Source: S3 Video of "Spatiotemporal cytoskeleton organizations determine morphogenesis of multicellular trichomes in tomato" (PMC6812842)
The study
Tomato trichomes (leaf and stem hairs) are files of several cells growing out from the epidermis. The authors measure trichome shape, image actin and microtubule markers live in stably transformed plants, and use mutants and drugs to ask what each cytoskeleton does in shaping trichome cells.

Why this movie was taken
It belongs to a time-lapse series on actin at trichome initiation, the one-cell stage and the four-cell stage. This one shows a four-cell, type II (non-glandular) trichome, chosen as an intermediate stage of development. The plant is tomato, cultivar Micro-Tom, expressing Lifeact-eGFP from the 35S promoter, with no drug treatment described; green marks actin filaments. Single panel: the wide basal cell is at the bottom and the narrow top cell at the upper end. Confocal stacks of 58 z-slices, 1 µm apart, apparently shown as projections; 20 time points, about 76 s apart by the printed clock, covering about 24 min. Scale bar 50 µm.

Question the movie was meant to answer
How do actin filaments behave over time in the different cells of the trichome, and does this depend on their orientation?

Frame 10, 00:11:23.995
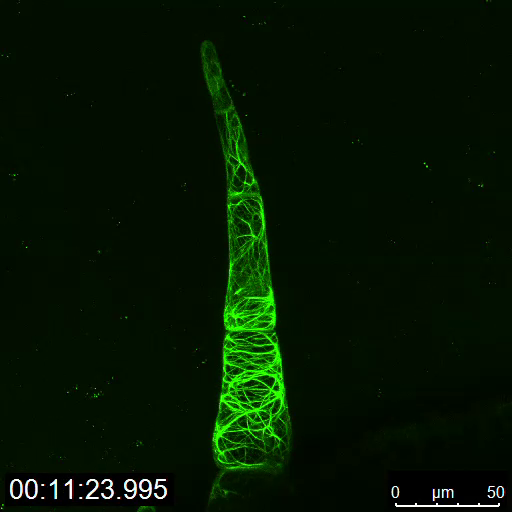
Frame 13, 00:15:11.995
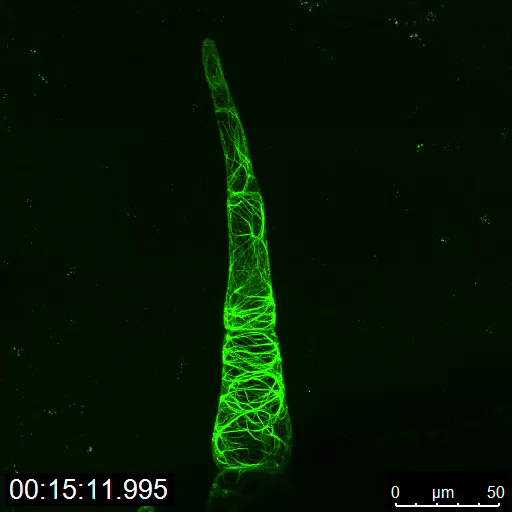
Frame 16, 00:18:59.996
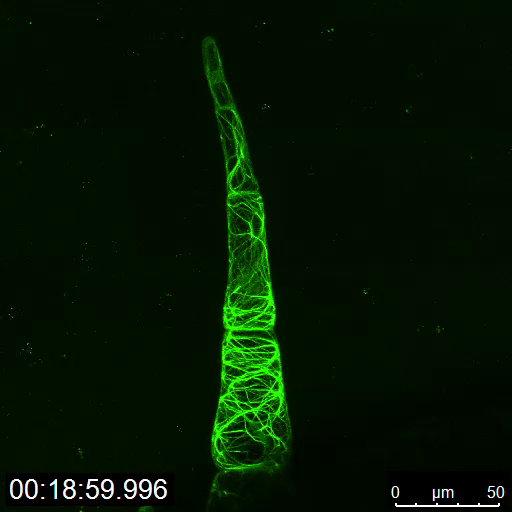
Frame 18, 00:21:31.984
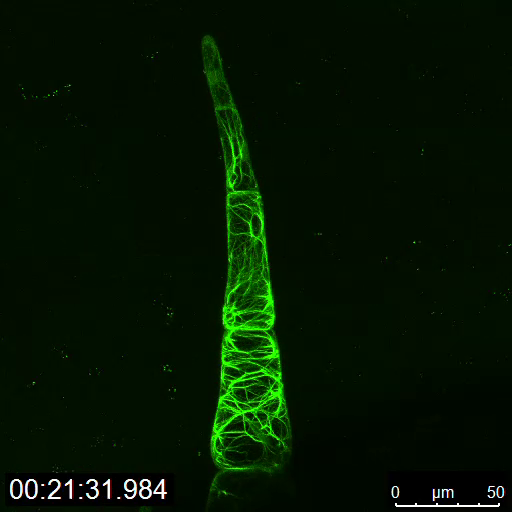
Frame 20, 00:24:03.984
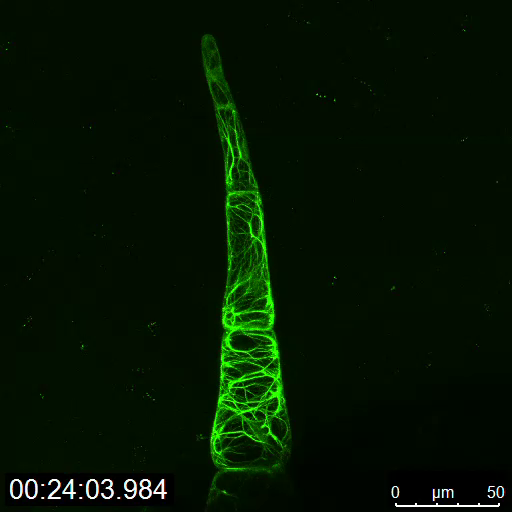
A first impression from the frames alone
Transverse actin array parts into a slit, then becomes a rimmed oval cage within about five minutes. Frames: strands that spanned the cell for about 19 min separate around a narrow opening. It rounds and enlarges (notes: about 15 to over 80 square micrometres), the strands inside largely clear, and a nearly continuous thick rim remains. Established: plant actin bundles can surround nuclei, plastids and vacuole lobes, and filaments can zipper into bundles. Inference: the slit-to-oval sequence looks like strands pushed aside and bundled around something arriving at the cross-wall, such as a vacuole lobe or organelle, more than uniform depolymerisation. It could also be a self-organised actomyosin ring. Lifeact cannot show the contents.

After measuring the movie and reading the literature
An actin-free window opens beneath a cell wall
In one cell of one tomato leaf hair, an oval patch under a cross-wall lost nearly all its visible actin in the last five minutes of filming, while most of the strands around it stayed; what caused this cannot be told from the film.

What is missing comes first: there are no z-slices, no vacuole or nuclear marker, and no second trichome, so the cause is untested. What follows is one event in one basal cell, at one of three cross-walls.

The tomato trichome basal cell carries transverse actin strands under its upper cross-wall. In the last five minutes an oval there loses nearly all its visible actin. Mean signal over the final footprint falls from 102-120 in frames 1-16 to 35 at frame 20, and the dark area grows from about 11 to 62 um2, or to 82-88 with a looser threshold. Among 711 overlapping patch positions in the lower trichome, this is the deepest fall: to 0.26. It is not alone, since the oval at the cell base falls to 0.43 and a spot just below to 0.44.

Two parts of the first description need changing. The array was not quiet until frame 16: frame-to-frame correlation falls from 0.89 to 0.72 from about frame 12, while the lower middle of the same cell stays near 0.9. Against this, parts of cell 2 also fall, and comparing codec keyframes alone shows a smaller change. Second, the rim gains only about 10-25%, and its continuity at a high cut-off does not rise, although saturation hides some gain. Strands were not clearly seen to slide apart.

The loss is also wider than the opening. The base of the next cell loses about 17% from frame 16 to 20, and the rest of the basal cell dims, while the upper cells do not. That excludes general bleaching, but a small sway leaves room for a depth contribution. Other gaps enlarge in the same frames, and a rimmed oval is in mid-cell from frame 1. Neither other Lifeact movie shows the same sequence; one of two shows a tip oval whose strands thin.

I favour local filament turnover with net loss (about 0.5). A vacuole lobe pushing strands aside is a serious rival (about 0.3), because the opening is dark and smoothly bounded. Imaging stress could trigger either.

The source paper's panel for this zone ends at 18:59, just before the opening; it draws some filament loss, and its text calls basal transverse actin "less dynamic". A rimmed oval is visible, undiscussed, in S2 Fig D. Circular actin bundles and minute-scale cortical remodelling are known in plants. What remains new is a single filmed opening: a new case of a known kind, of modest interest.

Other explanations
1. Vacuole lobe or other unlabelled body pushing strands aside (the reader's idea), about 0.3. For: smooth oval, very dark interior (upper-basal floor 22, against 27-40 in most other gaps), rim gain, authors infer highly vacuolated cells. Against: rim gain much smaller than interior loss; losses reach the next cell; the basal oval is as dark or darker (14-15). Untested: no tonoplast marker.
2. Tilt or depth change as main cause, about 0.1. For: sway at frames 14-19, dimming of the whole basal cell. Against: one spot falls to 0.26 while most of the cell falls far less; 58 um stack against an approximately 27 um wide cell. Its share in the general dimming is not excluded.
3. Self-organised actomyosin ring, about 0.05. Against: no steady contraction seen, rim not clearly new. Untested with myosin inhibition.
4. Nucleus arriving, about 0.03. Against: interior darker than cytoplasm; a diffuse patch with radiating strands near the cell base at frames 13-20 may be the nucleus (inferred).
5. Imaging stress as trigger of any of these: fits the late timing, the several gaps and two-cell dimming; untested.

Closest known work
Nearest, PMC6812842 (opened; source): same movie and zone; transverse filament depolymerisation reported in upper cells and drawn in box O. New here: only the later oval opening, in 1 cell, and that the array called less dynamic did not stay so.
PMC3953408 (opened): circular F-actin bundles, widespread and dynamic, in Arabidopsis root epidermis and root hairs; same shape class, but tracks for organelle turnaround, not a patch that clears.
PMC2435237 (opened): cortical actin in Arabidopsis cotyledon cells reorganises within 3-5 min of touch, actin elsewhere more stable over 10-20 min; same time scale and locality, opposite sign (accumulation).
PMC6801981 (opened): NET4 links actin and vacuole shape; relevant to rival 1, no clearing event.
PMC2504477 (opened): cytoplasmic F-actin labelled by a myosin head; background.
PMC13280191 (abstract only): the cortical array can remodel within minutes.
PMC10511709, PMC4411111 (abstracts only): actin-tonoplast links, vacuole bulbs.
Ten title/abstract searches found no paper on this sequence in a trichome; that is weak evidence of absence.

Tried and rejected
Rejected: bleaching as the cause (upper cells do not dim); chance fluctuation of one patch (deepest of 711 overlapping positions); strong rim bundling (not found, but insensitive test); uniqueness of rimmed ovals (a mid-basal oval exists from frame 1, others open late); clear steadily parting strands (not seen at 76 s sampling).
Not settled: codec effect on turnover (between-keyframe drop is clear, keyframe-only change is small, 0.60 to 0.47, and cell 2 bands at 248-266 are as low, 0.28); tilt or depth as part of the general dimming; contents of the opening.

